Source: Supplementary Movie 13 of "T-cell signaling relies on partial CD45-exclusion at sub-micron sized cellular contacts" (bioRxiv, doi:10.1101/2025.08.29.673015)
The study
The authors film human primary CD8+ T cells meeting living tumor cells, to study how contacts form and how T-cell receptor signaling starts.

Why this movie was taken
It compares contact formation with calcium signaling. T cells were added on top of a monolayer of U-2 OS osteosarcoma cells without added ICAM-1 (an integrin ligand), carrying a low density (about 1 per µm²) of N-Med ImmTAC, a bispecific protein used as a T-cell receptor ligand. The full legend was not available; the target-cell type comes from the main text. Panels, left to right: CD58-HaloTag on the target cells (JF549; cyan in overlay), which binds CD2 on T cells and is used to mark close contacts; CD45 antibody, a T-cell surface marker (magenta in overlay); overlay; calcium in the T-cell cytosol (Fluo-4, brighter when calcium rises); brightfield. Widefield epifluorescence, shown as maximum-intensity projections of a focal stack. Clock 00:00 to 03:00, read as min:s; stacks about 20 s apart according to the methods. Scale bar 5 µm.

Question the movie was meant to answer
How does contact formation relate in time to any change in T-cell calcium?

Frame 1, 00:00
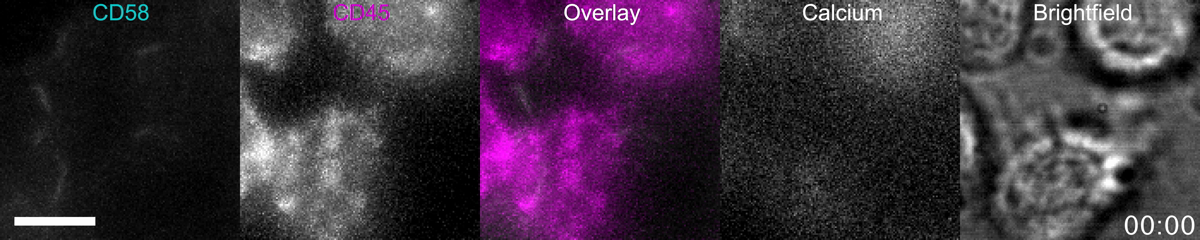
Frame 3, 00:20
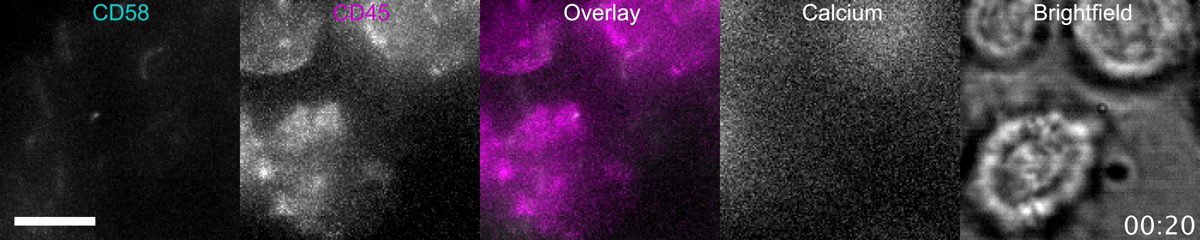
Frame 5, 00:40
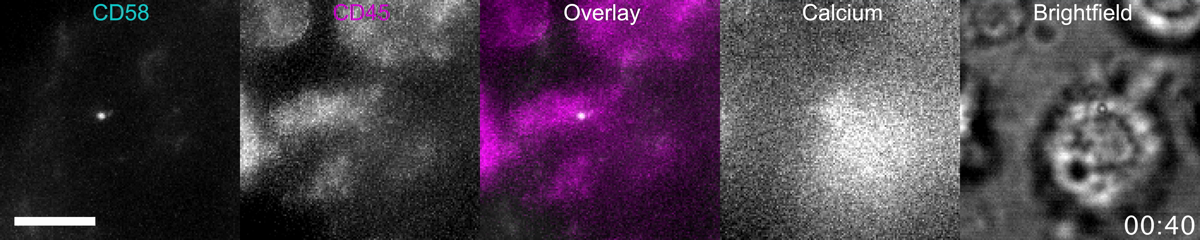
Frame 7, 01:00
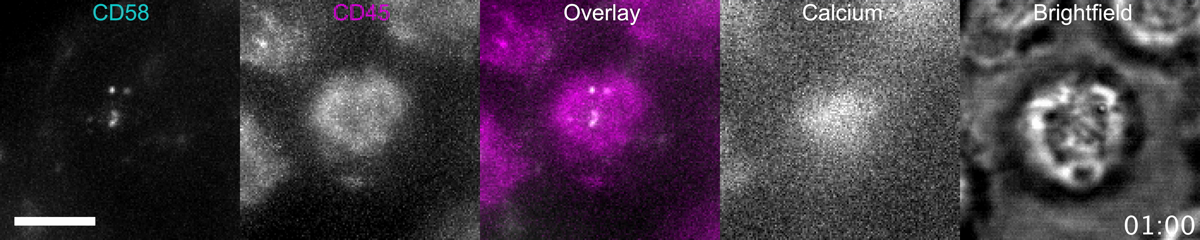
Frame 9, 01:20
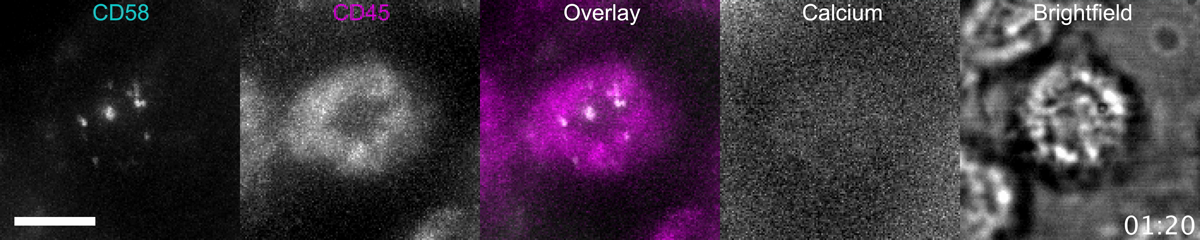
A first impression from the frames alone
One half-micrometre CD58 contact precedes a full-cell calcium rise that is over before most contacts form. Seen: a single CD58 punctum at 00:20 with Fluo-4 near background, bright Fluo-4 over the whole body at 00:40 with the punctum still tiny, dimmer at 01:00, near the starting level at 01:20 while puncta multiply. Known: receptor triggering releases ER calcium, and store-operated entry usually prolongs it. Inference: at about 1 ligand per µm², a spot this small should cover less than one ligand on average, so either the tip scanned or trapped ligands, undetected contacts contributed, or the trigger was not the ligand. The brevity suggests that entry was not sustained. A companion movie noted earlier shows the same order, which raises interest.

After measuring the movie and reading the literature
Calcium pulse follows first contact, then fades fast
In the two filmed killer T cells that could be measured, calcium rose within one 20-second step of the first visible contact with a tumor cell and had mostly faded 40 seconds after its peak while contacts kept multiplying; the paper already reports the order, and the fade may simply reflect a salt buffer with no listed calcium.

First, what is missing: no ligand-free or blocked calcium movie, no calcium add-back, and no visible ligand. The order and brevity can be measured; their causes cannot.

The first reader saw correctly. One CD58 spot, about 25 times above noise, appears at the T cell's edge at 00:20, where nothing is detectable at 00:00. At 00:40 it is still the only spot and Fluo-4 over the cell has risen from 41 to 210. At 01:20 15% of that rise remains; jittering the measuring disc 300 times does not change this. Spots meanwhile go 1, 5, 9 and later 17, so about half precede the end of the pulse. The whole panel also brightens at 00:40, probably widefield glow.

Movie 14 repeats the rise and fade, making 2 of 2 measured cells, with 18% of the rise left at the same time. Two differences count against a tidy rule: I counted three spots before that rise, not one, and its local contrast stays at about a third of peak. Fig. 4g looks like a third case, but a neighbour in the panel darkens together with the cell, so I do not count it.

The order is the authors' own result. The legend, text, Fig. 4j (this cell) and Fig. 4l (6 of 10 cells without ICAM-1 at one contact) report it. The same group had shown on bilayers that one or two contacts with one or two ligands can suffice, and that spreading follows calcium. That eases the reader's worry about ligand number, which holds only for a snapshot of an immobile surface (inference).

I did not find the brevity discussed in the paper. The Methods suggest a plain cause: medium was replaced by PBS with HEPES and magnesium sulfate for calcium imaging, with no calcium listed. Store release would then give a pulse and store-operated entry would have little to carry; the sustained phase is known to need external calcium, and in another lab's T cells signals lasted at least five minutes. I give this 0.65. The PBS formulation is unspecified, only two cells were measured, and a self-limited signal remains possible.

So the reader's inference that entry was not sustained is reasonable, but it should not be taken as biology of single contacts. What is left as new is an experimental caveat: flux duration in these two movies should not be treated as physiological until repeated with calcium in the buffer. Contact number at flux onset is not affected by this argument. In passing, the grey CD45 panels at 0 and 20 s in Fig. 4j look swapped.

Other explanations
(1) Self-limited or oscillating signal independent of buffer: not excluded, about 0.15-0.2. Low ligand as its reason is not tested: Fig. 4g (about 60/um2) also looks brief, but see (3). (2) Bleaching or dye loss adding to the decay: about 0.1; cannot make the rise; later top-left Fluo-4 signal rises again to 129, and the cell does not fall below its start. (3) Lamp, stray light or display change: about 0.05 in Movie 13. For: whole panel rises at 00:40. Against: cell disc rises about 169 units while the top-right region rises about 30 and top-left about 8, and the fade is not shared by top-left (84, 102, 73, 87). In Fig. 4g, however, the bright neighbour at lower left also goes black at 40 s although still present in brightfield, so a display or lamp change is possible there and I do not count that cell. (4) Focus: 17 planes x 200 nm do not hold a whole cell, so amplitude can be distorted. Against as cause: signal falls as the cell settles and spreads; in Movie 14 CD45 is sharp at 00:20 with low Fluo-4. <0.05 alone. (5) Ligand-independent trigger: about 0.1-0.15; the authors cite a 20% false-positive calcium rate on bilayers. (6) Undetected contacts between or outside stacks: possible; 20 s steps cannot show that the first spot was the trigger. (7) Cell swap: about 0.05.

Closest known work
Nearest, apart from the source: PMC10036606 (opened), same group, bilayers. Same: calcium marks onset of spreading, many contacts follow, some cells signal after 1-2 contacts, 1-2 bound pMHC per contact suffice; calcium buffer PBS + 2 mM MgSO4. Differs: bilayer, not living tumor cell. PMC8222282 (opened): microvillar contacts on antigen-pulsed B cells raise calcium before a flat synapse; signals kept at least 5 min, often fluctuating. PMC3690356 (opened): review, sustained phase needs extracellular calcium. PMC4729531 (opened): TCR calcium entry; passages read show thapsigargin without calcium, then add-back. PMC11969063 (not opened, abstract). What is left as new: only the measured fade in 2 of 2 cells and its link to the buffer, an experimental caveat rather than a new phenomenon.

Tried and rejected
DoG > 15 picked up target-cell ridges already present at 00:00; raised to 30. Automatic brightfield segmentation merged neighbours; replaced by hand-placed discs, then tested with 300 jittered positions and radii. Fig. 4g as a third repeat: withdrawn because its neighbour goes dark too. Argument that Fig. 4g excludes low ligand as the cause of brevity: withdrawn with it. Literature searches for a TCR-evoked calcium-free transient of matching duration: no measured match.

